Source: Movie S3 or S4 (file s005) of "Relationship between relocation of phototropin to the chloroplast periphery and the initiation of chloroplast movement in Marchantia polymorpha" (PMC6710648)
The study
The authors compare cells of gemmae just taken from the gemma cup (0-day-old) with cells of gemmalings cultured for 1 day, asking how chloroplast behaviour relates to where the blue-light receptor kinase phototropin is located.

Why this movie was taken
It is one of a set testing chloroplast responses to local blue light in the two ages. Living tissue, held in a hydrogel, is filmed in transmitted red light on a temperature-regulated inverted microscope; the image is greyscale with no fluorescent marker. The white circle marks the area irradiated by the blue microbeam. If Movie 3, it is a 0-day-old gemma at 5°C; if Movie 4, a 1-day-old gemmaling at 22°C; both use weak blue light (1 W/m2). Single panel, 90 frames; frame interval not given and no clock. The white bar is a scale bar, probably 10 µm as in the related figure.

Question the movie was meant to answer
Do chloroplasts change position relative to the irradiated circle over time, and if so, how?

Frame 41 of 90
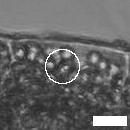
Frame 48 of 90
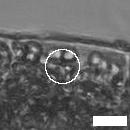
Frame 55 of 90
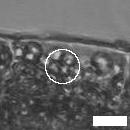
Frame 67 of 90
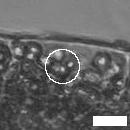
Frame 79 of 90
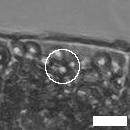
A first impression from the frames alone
The cell sorts its chloroplasts into a group held in the beam and two groups at the side walls. At frame 1 chloroplasts form a nearly continuous row under the outer wall. By frames 62-69 three or four compact bodies sit in darker cytoplasm inside the beam. A smooth, chloroplast-poor strip separates them from the far-wall group, and the opposite group is pressed near its own wall. The mixed directions in the notes might therefore be two processes: unlit chloroplasts going to side walls while weak light retains those already in the beam. Retention without recruitment would look like neither accumulation nor avoidance. The gap on the opposite flank is less clear, and a mottled body later appears in the strip. Light-dependent retention is a guess.

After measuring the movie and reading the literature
A clear strip opens beside a strong beam
In one freshly harvested liverwort cell a thin clear strip opens under the outer wall, mainly because one chloroplast moves about 4.5 micrometres toward the side wall; the spots in the beam keep moving and nothing shows that light holds them, and by its layout the movie shows a strong beam, not a weak one.

The test that the claim needs, a cell with no beam or a displaced beam, does not exist here, so no cause is shown. Everything below is one cell.

The first reader saw chloroplasts held in a weak beam and others sorted to two side walls. By its layout the movie is instead the avoidance example for dormant 0-day gemmae, for which the Methods give strong blue light, 10 W/m2 at 22°C. The match is by eye, but the other two 0-day movies fit the other two rows.

The strip is real. The longest smooth stretch under the outer wall grows from 0.9 to 5.6 µm by frame 61 and then shrinks. The same measure stays below 3 µm in both other 0-day movies. It is shallow, with blurred bodies below it, and begins before frame 41. The printed figure shows it without comment.

The tissue drifts about 1.26 µm to the right under the fixed circle, though estimates on the left disagree. Six of six shallow unlit tracks move toward their nearer side wall with or without correction; only one moves far, about 4.5 µm. Three other unlit tracks barely move sideways. Outward motion from the beam, 11 of 15 automatic tracks, is not specific: a false centre to the left also gives 11 of 15, and one to the right 7 of 12.

The lit spots number four at the start and four at the end. That fits staying, but equally fits failure to avoid. They are not held still: three of six partial tracks move about 2 µm, and the local pattern changes fast. This refutes immobility, not residence; residence caused by light is untested.

I favour slow, undirected or side-wall movement in a weakly responsive cell, about 50%. Red-light wandering and dark positioning at shared walls are known in older tissue. Weak avoidance of strong light is close behind at 33%: the strip appears only in the strong-light 0-day movie, and the authors' own curve sits 2-3 µm above zero. Against it, lit spots do not decrease, and near-beam motion is no larger than in the weak-light 0-day movie. Light-dependent retention gets 7%, drift or focus alone 10%.

One further point is a lead only. The beam area changes faster than all 13 outside patches here, and not in the other two 0-day movies. Drift and crowding were not removed, and the 1-day movies give no clean support.

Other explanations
1) Weak, incomplete avoidance of strong blue light, about 33%. FOR: 6 of 6 shallow tracks outward; strip only in the strong-light 0-day movie (1 of 1 against 0 of 2); the paper's 0-day curve is already 2-3 µm up from about 20 min. AGAINST: in-beam spot number unchanged, 4 to 4; the main mover starts outside the circle; false centres score nearly as well; the 1-day cell clears its beam, this one does not; automatic uncorrected radial motion near the beam is 0.56 ± 1.36 µm, no more than s006 at 0.64 ± 0.54.
2) Light-dependent retention of lit chloroplasts, about 7%. FOR: in-beam spot number stays constant and no track was seen to leave. AGAINST: beam inferred strong; in-beam spots move as fast as unlit ones (medians about 4.2 and 2.9 µm per 100 frames). Note: movement refutes immobility, not residence; residence caused by light is untested. Failure to avoid looks the same.
3) Focus or drift makes the pattern, about 10%. FOR: walls shift, the left wall changes focus, drift estimates disagree on the left. AGAINST: R1 is detected in all 90 frames and moves 4.35 µm after correction; direction holds in 6 of 6 without correction.

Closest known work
Nearest: PMC6710648 (source, opened): the same cell, with the strip printed; says no movement. Left as new: only the measured strip and divergence in one cell.
PMC10321007 (opened, passages): random walk under red light before a weak beam; same species and a similar microbeam system, but gemmalings.
PMC9802274 (opened, passages): dark positioning along walls shared with neighbours, and 1-min, 90-min microbeam tests; same final geometry, but gemmalings and 24 h of darkness.
PMC5045877 (opened, passages): actin-dependent cold positioning at anticlinal walls in 1-day gemmalings; different trigger.
PMC4853393 (opened, returned only references): no use.
In the passages read none describes a lit group held between two unlit groups.

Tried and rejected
Phase correlation including the circle: false zero drift. Kymographs: mixed depths and circle stripes. Automatic tracks, uncorrected: no in-beam track survived to f51, and only n = 9 near the beam. The same tool finds 2.19 ± 1.82 µm (n = 6) in the 1-day avoidance control, so it can see a response, but the groups are small. My earlier statement that low persistence contradicts retention was too strong: it speaks against immobility only. My earlier use of the 1-day movies as support for stirring is withdrawn. A pale band next to the wall is visible by eye in s006, but the smooth-run measure does not count it.

